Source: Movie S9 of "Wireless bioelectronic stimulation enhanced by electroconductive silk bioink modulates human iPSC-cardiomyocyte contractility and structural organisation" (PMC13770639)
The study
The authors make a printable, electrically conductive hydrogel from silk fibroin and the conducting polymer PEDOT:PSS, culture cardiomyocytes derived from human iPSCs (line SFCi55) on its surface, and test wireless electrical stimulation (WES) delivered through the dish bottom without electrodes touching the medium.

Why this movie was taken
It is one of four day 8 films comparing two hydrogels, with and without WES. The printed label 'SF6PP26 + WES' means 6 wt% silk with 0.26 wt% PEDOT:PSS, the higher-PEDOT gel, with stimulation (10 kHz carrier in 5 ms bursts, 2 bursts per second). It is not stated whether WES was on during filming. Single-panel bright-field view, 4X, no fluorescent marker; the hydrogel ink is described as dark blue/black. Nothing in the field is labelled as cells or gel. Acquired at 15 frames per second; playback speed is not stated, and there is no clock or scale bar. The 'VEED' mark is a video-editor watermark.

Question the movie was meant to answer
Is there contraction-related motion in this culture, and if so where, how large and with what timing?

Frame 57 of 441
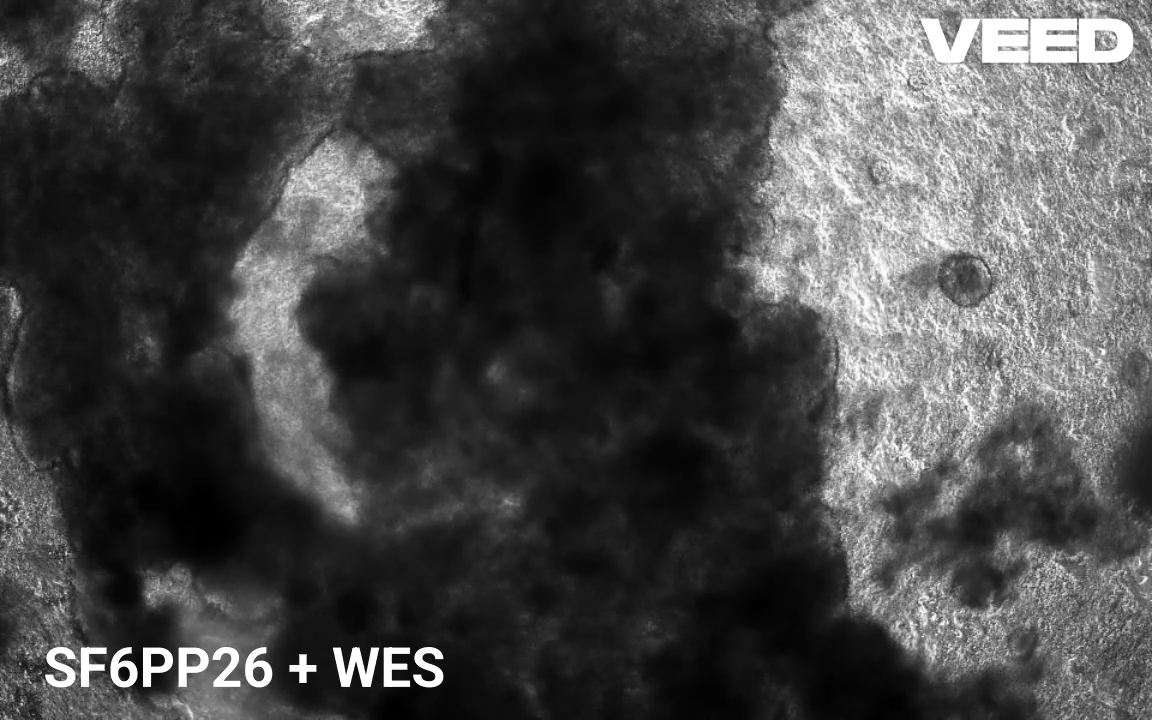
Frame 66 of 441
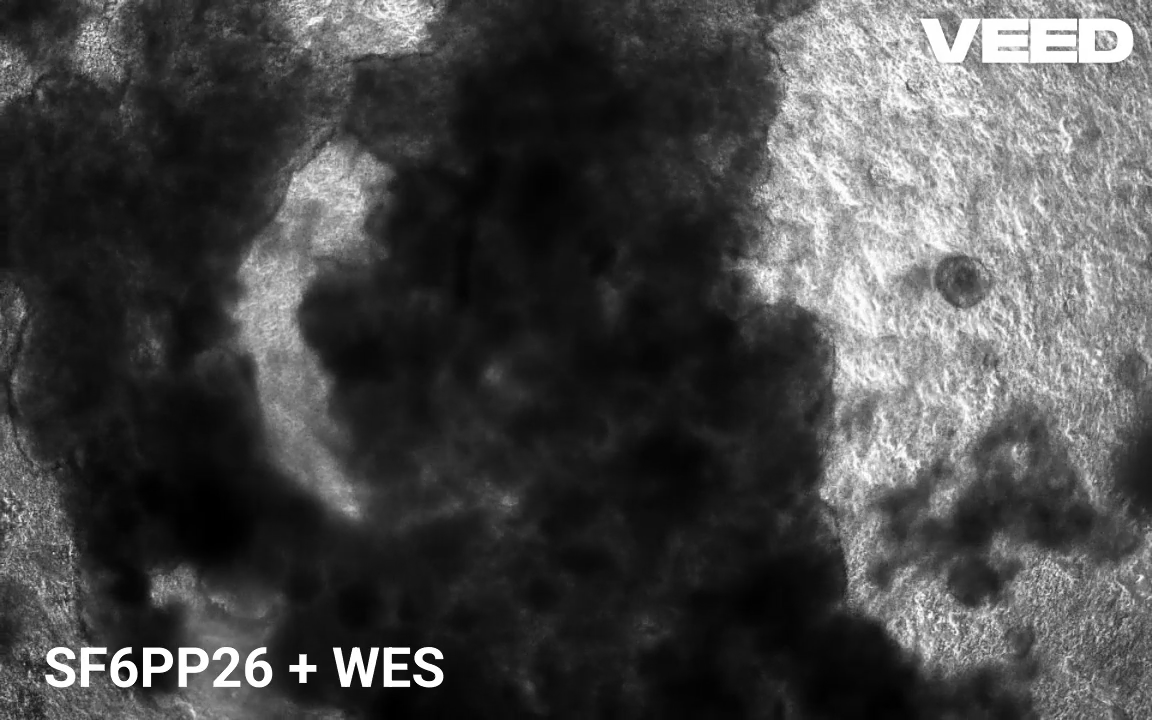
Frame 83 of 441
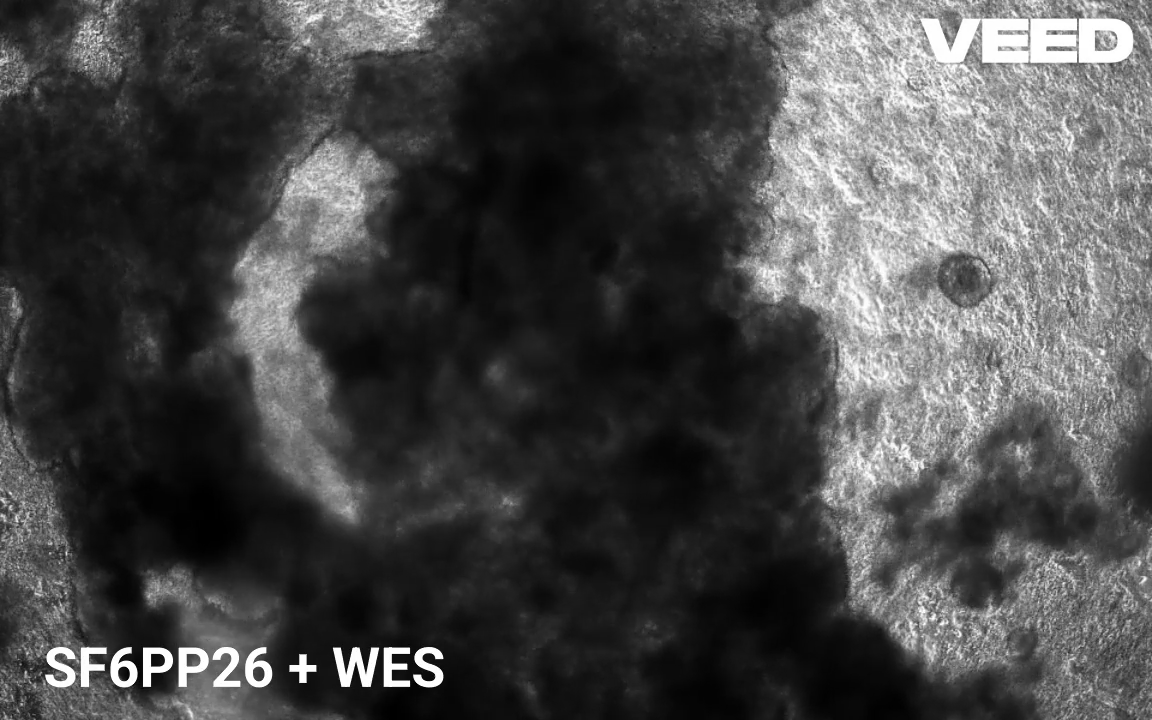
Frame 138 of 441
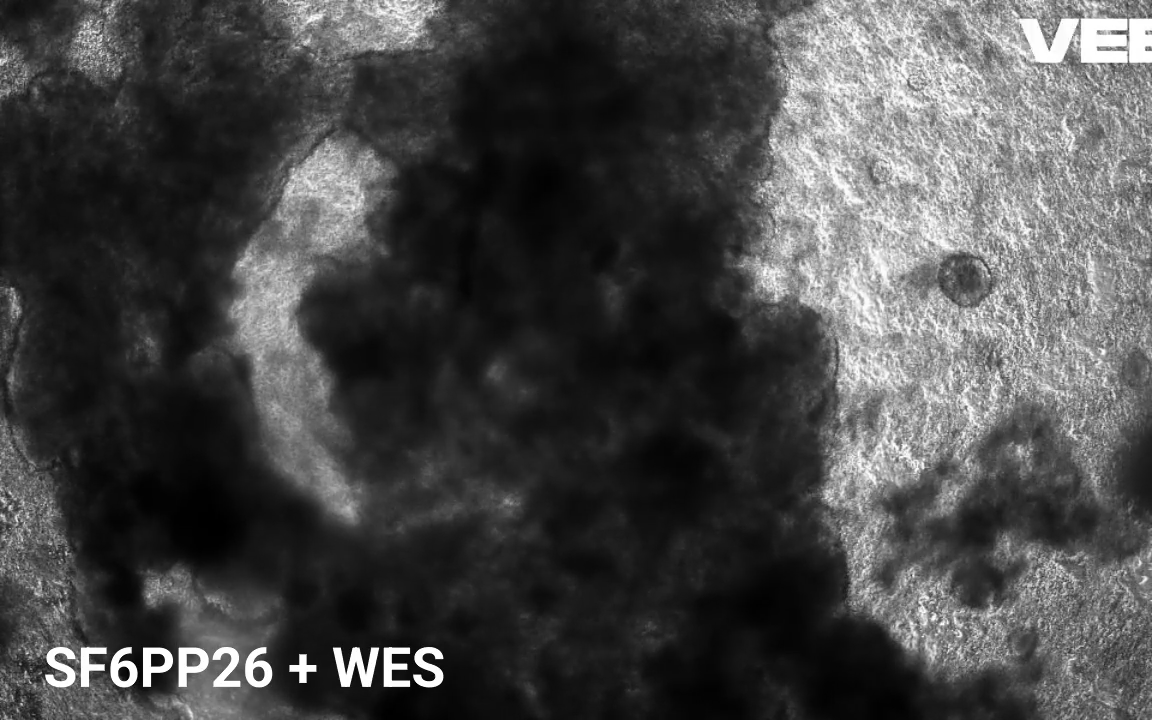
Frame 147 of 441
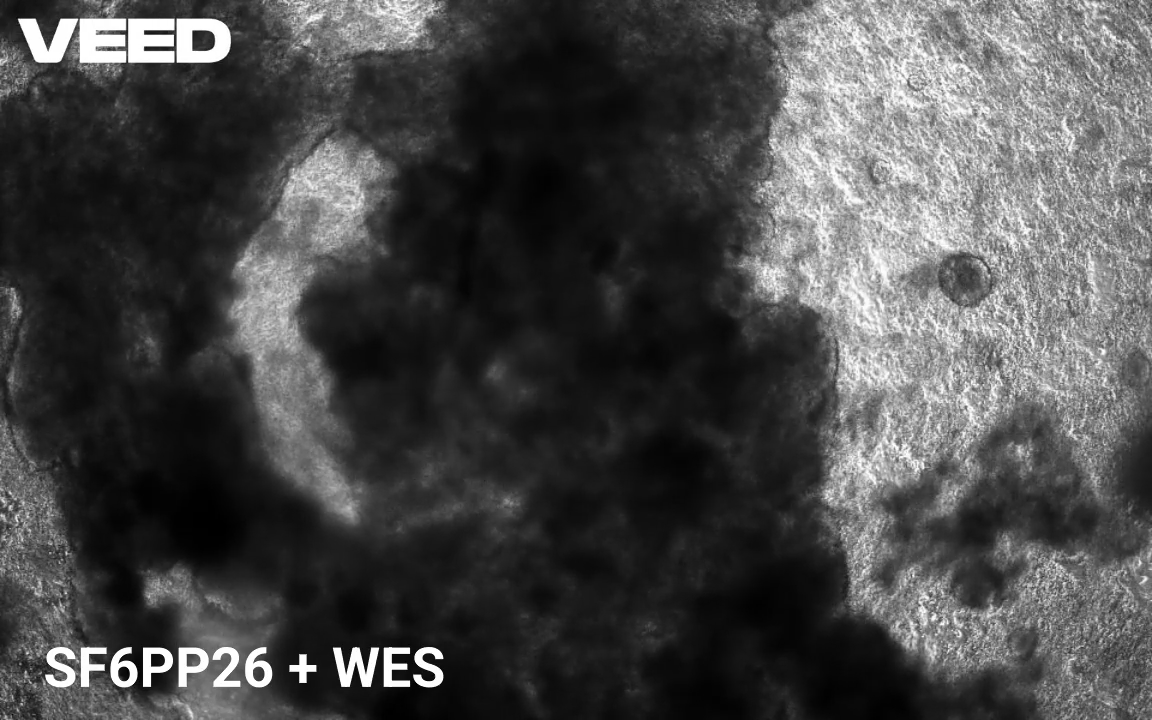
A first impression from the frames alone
The file's own cadence may turn the 1.4 s rhythm into 1.5 s, exactly three WES burst periods. Seen: matching phases of the five pulls recur about 90 file frames apart (about 57, 147, 237, 327, 417). About 103 distinct camera images fill 441 frames, or about 4.28 frames per image, held for four or five frames. A 15 per second source in a 60 per second file would be held for exactly four frames. Inference: if the file runs at 60 frames per second in real time, its image rate is about 14 per second and 90 frames is 1.5 s. That is 40 beats per minute, or one beat per three 2 Hz bursts. The notes argued against 1:3 capture unless the camera was about 6% slow, and the hold pattern points to about that correction. The file rate and the WES state during filming are not given, and a spontaneous rhythm could fall near 1.5 s by chance, so this reopens pacing and does not show it.

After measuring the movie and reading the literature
Beat takes about three seconds, not 1.5
The suggested match between the heart-cell beat and every third stimulation pulse came from assuming a playback speed twice too fast; on the clock that best fits the paper's other films and reported beat rates, the beat takes about 3 seconds, and this film does not show that the stimulator times it.

Three decisive tests could not be run: reading camera or container timestamps, aligning beats with logged bursts, and switching the stimulator. What follows tests the clock, not the cause of beating.

The first reader saw something real. The tissue in S9 pulls five times; 3 of 4 intervals are 90 file frames and one is 95. Images are held four or five frames, and 102 of 102 changes fit a 30/7-frame grid, against 4 of 102 for a four-frame hold. The same grid holds in 3 of 3 other bright-field films.

The step to 1.5 s, one beat per three bursts, needs 60 frames per second. Bench film S5 argues otherwise: 36 LED flashes are all 10 file frames apart, and the generator shows a 1 Hz waveform with three spikes, giving 30. The written 2 Hz would give 20. The editor watermark moves at the same frames in 6 of 6 films, which supports, but does not prove, a shared rate.

The published beat rates are a second check. At 30 frames, or 7 images, per second, S6 and S7 match closely (14.2 against 14.19; 18.8 against 19.01). S8 is a weak check, because its regions differ and the published spread is wide. S9 itself is about 10% low, outside its SD (19.8 against 22.07 +/- 0.94). At 60, S6, S7 and S9 are far off. So the S9 beat is about 3.0 s. If the stated 15 images per second is right and playback is slowed, it is 1.41 s. Neither is 1.5 s.

Three seconds is close to six 2 Hz periods, and three of four intervals fit within 0.02 period. Against locking, the second interval is 6.22 periods in all four regions and three thresholds, and later beats keep that shift. Other stimulated films fit 0 of 2 (S7 6.38; S13 irregular), while unstimulated S8 gives 4.08. On the 15-per-second clock S7 would be 2.98, but unstimulated S6 would be 3.94. Near-whole numbers therefore occur without stimulation. Locking with a slip is not excluded.

The authors call these regions spontaneously beating and the stimulation a conditioning cue. This film gives no reason to overturn that. Fig. 7E and the supplementary graphics could not be opened. The nearest outside paper I opened, PMC12900431, already treats n:m locking of cardiac rhythms. What remains is a reporting matter: about 7 images per second against the stated 15, and a bench demonstration that appears to deliver three bursts per second against the stated two.

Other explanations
1) 1:3 capture at 1.5 s (about 2%). Needs 60 file frames/s. For: 3 of 4 intervals would be 2.99-3.00 periods. Against: the fourth is 3.11; LED spacing; S6, S7 and S9 published rates would all be about doubled.
2) Higher-order locking at 3.0 s (about 3%). For: 3 of 4 intervals are 5.98-6.00 periods of 2 Hz (8.97-9.00 of 3/s); this near-fit is real in the numbers. Against: one interval is 6.22, seen in all 4 regions, and later beats keep the shift of about 0.11 s instead of returning to the grid; other +WES films 0 of 2; unstimulated S8 4.08; WES state unknown. A single slip during otherwise locked beating is not excluded.
3) True 15 images/s, slowed export (about 10%): 1.41 s, 2.83 burst periods. For: Methods. Against: published rates match 7/s. On this clock S7 +WES is 2.98 periods, a near-whole number that would favour pacing there, but unstimulated S6 is 3.94, so such values occur without WES. It does not rescue 1.5 s in S9.
4) Images dropped at the camera: cannot be tested; export irregularity is argued against by 102 of 102 grid steps.

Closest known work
PMC13770639 (source, opened) is nearest: same films, group beat rate 22.07/min, and the statement that WES is not frequency-locked pacing. Differs: no subharmonic test. PMC12900431 (opened by keyword): hiPSC-CM phase resetting under optical stimuli, entrainment zones in models, and 2:1 and 3:1 locking inferred from modelled patient rhythms; n:m locking is a known kind; differs in stimulus and known stimulus times. PMC5805275 (opened by keyword): MUSCLEMOTION recommends more than 70 frames/s; does not address this clock problem. PMC10937149 (listing only, a check, not opened): cells following a set beat rate. What is left as new: only the time-base correction and a possible 3/s bench burst rate; no new biology.

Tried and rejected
60 frames/s playback (LED spacing, published rates); exact 4-frame hold (98 of 102 mismatches); splice at 250/251 (one extra step; treated as compression); threshold or region as the cause of the long interval (12 of 12 measurements keep it); whole-number test across films at 7/s (S6 8.45, S7 6.38, S8 4.08, S9 6.06); S13 calcium as support for locking (intervals 136-198 file frames, CV 16%). S8 regions were uneven: two overlapping crops gave 29.1/min, one crossed threshold only three times (19.3/min), one gave no interval, so S8 is a weak clock check. Published traces could not be opened.

